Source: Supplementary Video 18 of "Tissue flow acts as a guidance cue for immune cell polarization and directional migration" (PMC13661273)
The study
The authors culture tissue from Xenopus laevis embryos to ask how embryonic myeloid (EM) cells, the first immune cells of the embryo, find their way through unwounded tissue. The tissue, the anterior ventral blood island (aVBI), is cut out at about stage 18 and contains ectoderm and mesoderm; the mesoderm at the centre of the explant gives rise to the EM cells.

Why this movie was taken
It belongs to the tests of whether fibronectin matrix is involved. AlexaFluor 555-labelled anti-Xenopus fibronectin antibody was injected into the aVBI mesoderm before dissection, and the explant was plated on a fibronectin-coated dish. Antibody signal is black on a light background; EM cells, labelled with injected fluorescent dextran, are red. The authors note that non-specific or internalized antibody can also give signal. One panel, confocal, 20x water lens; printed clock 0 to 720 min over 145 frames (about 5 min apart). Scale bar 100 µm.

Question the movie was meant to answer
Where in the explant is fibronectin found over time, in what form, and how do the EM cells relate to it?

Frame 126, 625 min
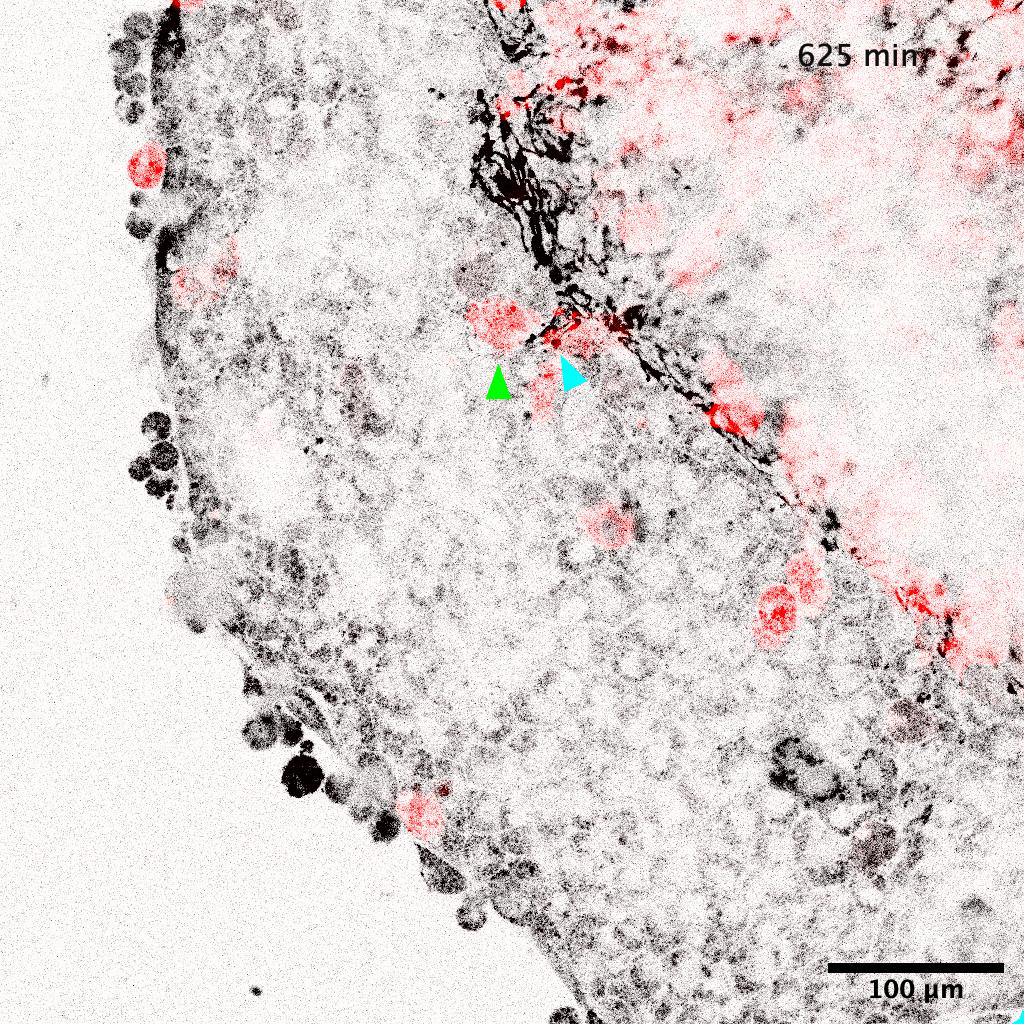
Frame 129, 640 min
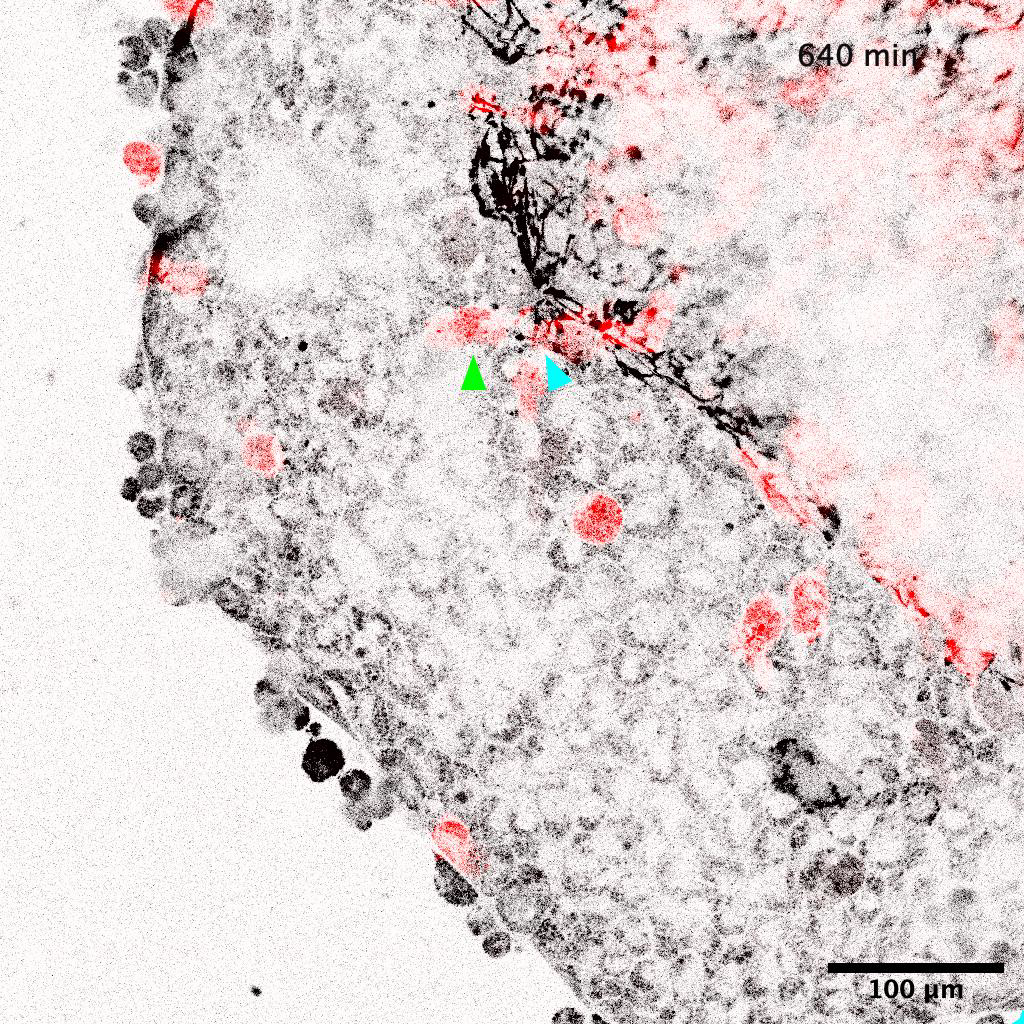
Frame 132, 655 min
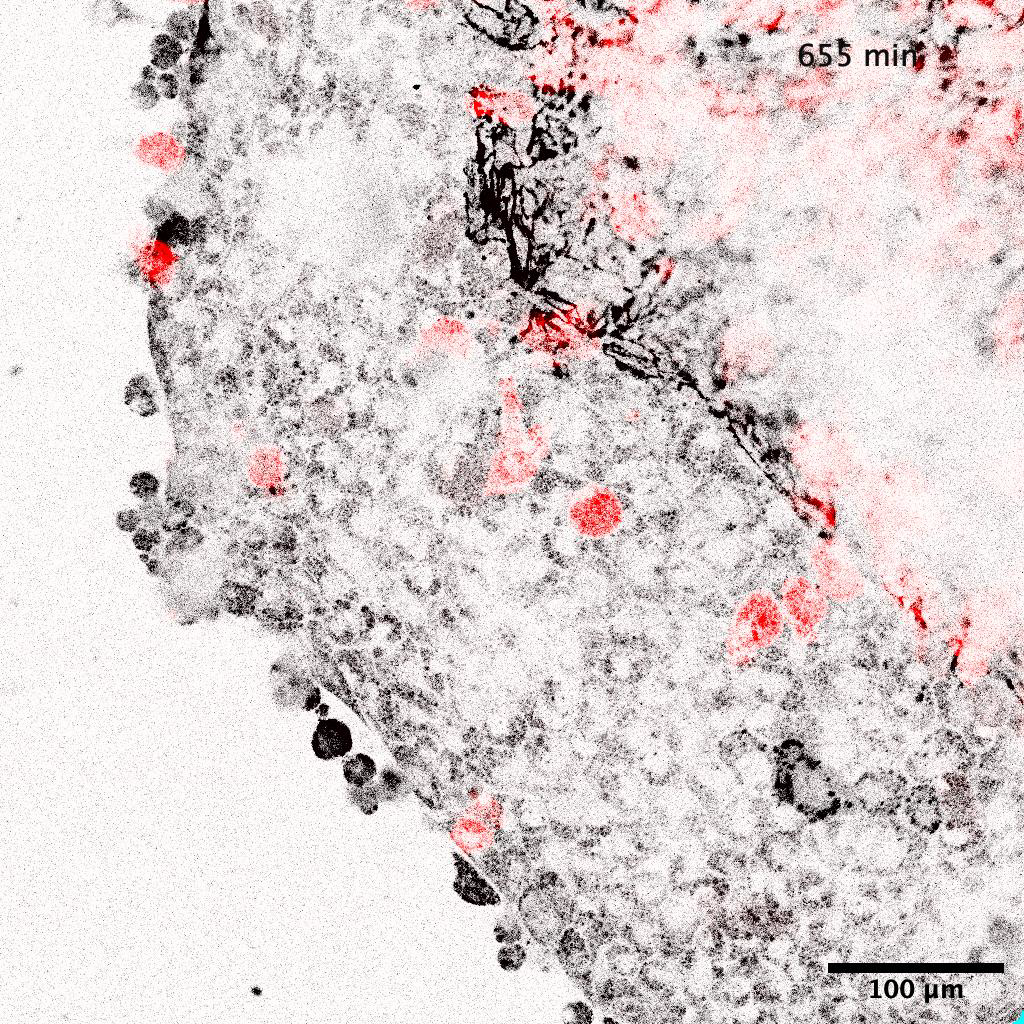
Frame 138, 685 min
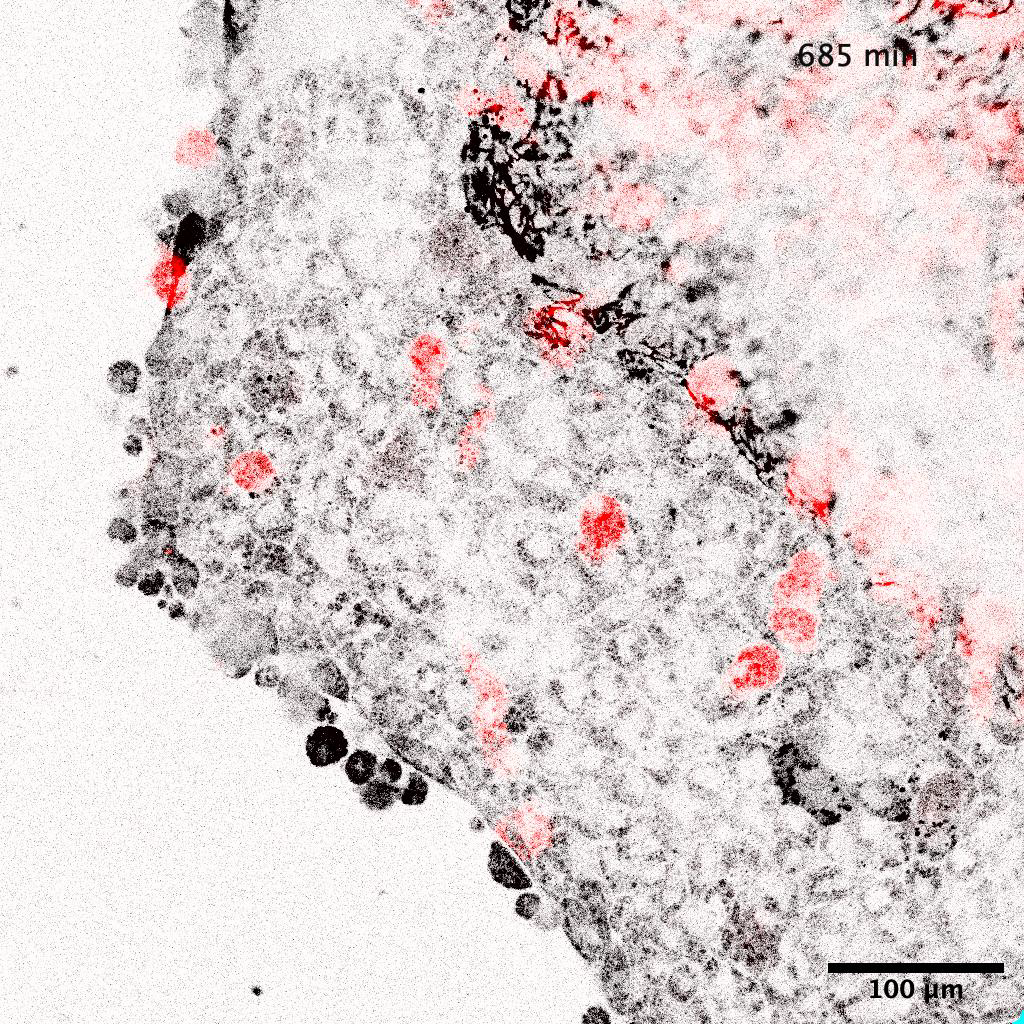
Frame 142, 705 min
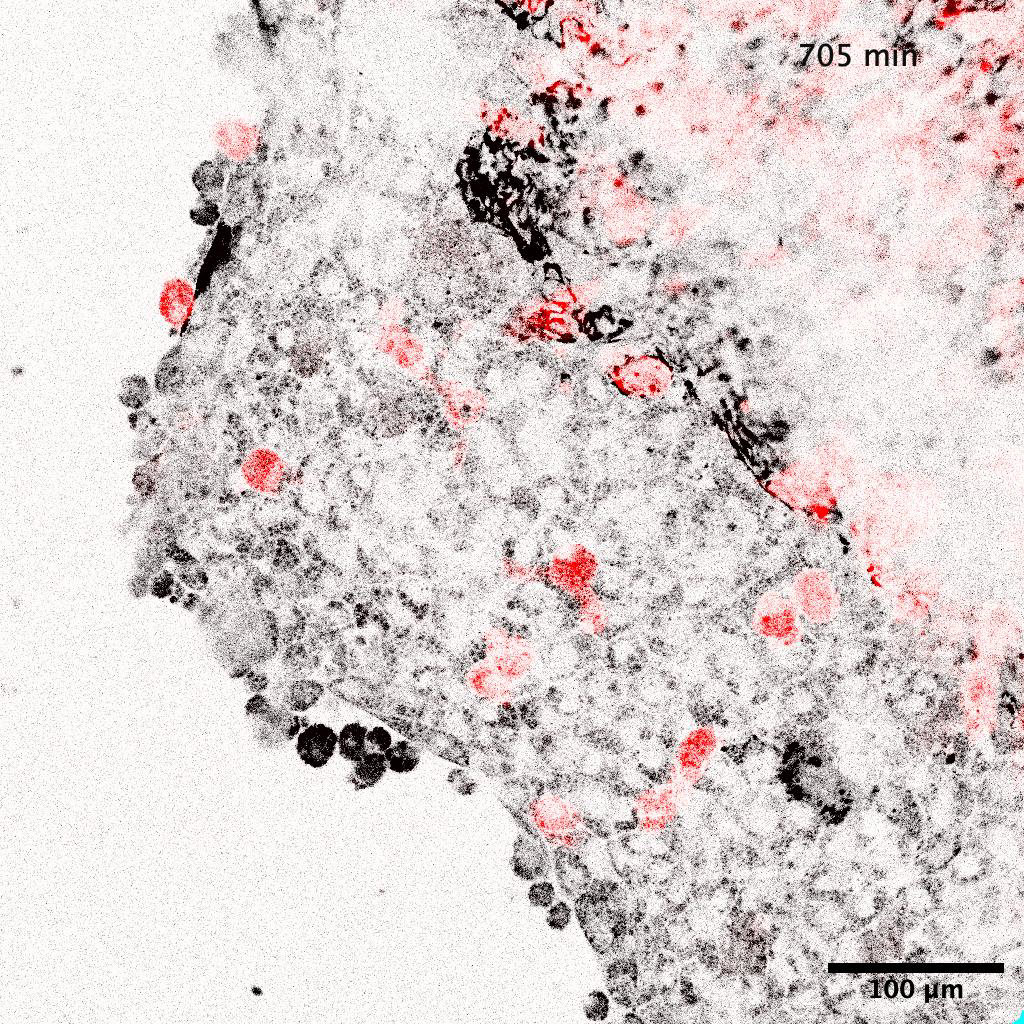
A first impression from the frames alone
The fastest EM run starts right after two EM cells overlap. In the frames, a newcomer reaches a slow EM cell outside the mesh and the two lie together at 655 min. By 660 they are apart and one runs roughly 120 µm outward in 25 min while the other moves little. Established elsewhere: fly haemocytes disperse through contact inhibition of locomotion. Inference: a collision may repolarize one partner and drive dispersal without any matrix track. This is one event and the identities are lost at the overlap.

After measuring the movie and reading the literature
Fast immune cell passes another without turning back
In one encounter, a young frog immune cell that made the longest run in the film brushed past a slower one, but its front was already advancing outward when the two were first seen touching and it kept a broadly outward course, so this film does not show that the touch started the run.

Embryonic myeloid (EM) cells leave the mesoderm and crawl through the ectodermal sheet. The first reader saw two overlap outside the fibronectin mesh, one then running about 120 µm, and suggested that the collision had repolarized it.

The decisive tests are missing: 5-min frames cannot isolate speed just before contact, depth is unknown, and this is one event.

The run is real: 120.5 µm net in 25 min, the largest of 310 overlapping windows, while the partner moves about 16 µm and drift is small. The runner is most likely the newcomer: the slow cell's stalk and area persist through the one merged frame. The newcomer cannot be sized beforehand, so a swap is unlikely but possible.

The run does not begin after the overlap. The newcomer's front is already advancing 29-46 µm in the step before, 42-56 µm in the overlap step, and 20-35 µm per step afterwards, over six settings. Its heading stays broadly outward, with a later swing of about 50°; neither cell reverses at the contact. Fly haemocytes accelerate at first contact, then slow and part. A brief push on contact would escape these frames, and part of the first step may be entry into the plane.

Long runs also occur without a visible partner: windows above 40 µm come from 5 of 14 isolated tracks here and 3 of 20 in Video 19 (examples), though none reaches 120 µm.

Some measurements point the other way. In Video 19, displacement after leaving contact exceeds that of isolated windows (13.0 against 4.4 µm), in 8 of 9 tracks having both, but not clearly among faster cells (p = 0.25). In this movie 2 of 4 departures were long against 14 of 209 isolated windows (p = 0.29), yet both long ones lack a separate red partner. Cells that separate are movers by definition, so these comparisons are biased towards contact. That none of 27 Video 19 departures was long says little, as about 0.2 would be expected.

The likeliest reading, about 68%, is an outward exit with a pass-by. Its cause is untested; transient confinement is a guess from speeds lying above the native mean and at or below that of compressed cells.

The source paper already offers contact inhibition as a possible reason for leaving the cluster, added at review, without measured collisions in what I read. Fig. 4f was not supplied and was read only as a legend. What remains is one described encounter, of low interest. Frames every 10-30 s, depth, and many registered collisions would decide.

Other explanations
1. Contact started or boosted the run (about 12%). For: contact precedes nearly all of the run; the front is fastest in the overlap step in some settings; departures are followed by larger displacement in Video 19; fly haemocytes accelerate forward at lamella contact, about 2 min before microtubule alignment, too brief for 5-min frames. Against: outward heading kept, no reversal, front already advancing 29-46 µm in the preceding step.
2. Identity swap (about 8%). For: one merged frame, runner not sized beforehand. Against: stalk continuity and area of the slow cell.
3. Following a faint, weakly red cell that crosses the same area at frames 129-131 and is passed at 132-134 (about 8%). Untested; they diverge.
4. Other, including part of the first step being entry into the plane (about 4%).
Detail compatible with any of these: no physical touch because of different depths (about 30%); the paper describes movement up and down.
Drift or a splice as the source of the run: excluded.

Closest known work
PMC13661273 (source, opened): nearest. Same cells; offers contact inhibition as a possible reason for leaving the cluster, and reports intrinsic motility and mean speeds. Left as new: only the description of one pass-by and one 120 µm run; no mechanism.
PMC4398973 (opened by passages): fly haemocyte dispersal needs contact inhibition, with forward acceleration, slowing and parting, filmed at 5-10 s. Differs: many registered collisions and real repulsion.
PMC8321020 (opened by passages): fly macrophage change of direction after contact; small selected sets, clear differences only in specific conditions.
PMC13607135 (opened, word search only): Xenopus primitive myeloid cells; no match for contact inhibition, collision, repulsion or speed.
PMC4509518, PMC4761371, PMC3877381: abstracts only.

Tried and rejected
Using '0 of 27 long departures' as evidence against contact: rejected, since only about 0.2 are expected. Using the higher departure medians as evidence for contact: not accepted, because of selection for separating cells, overlapping windows and split masks, but reported. The two long departures in this movie, frames 81 and 117: no separate red partner. The target event itself drops out of the automatic test because it is merged at frame 132. The runner's reversal at frames 138-139 near an EM cell at the sheet edge: gap 19 µm at 138, so no body contact seen. A row of three cells at frames 137-141 from which one leaves: seen, not scored; it could be a second contact-then-run case. Video 3 too crowded, Video 2 only about 35 min.

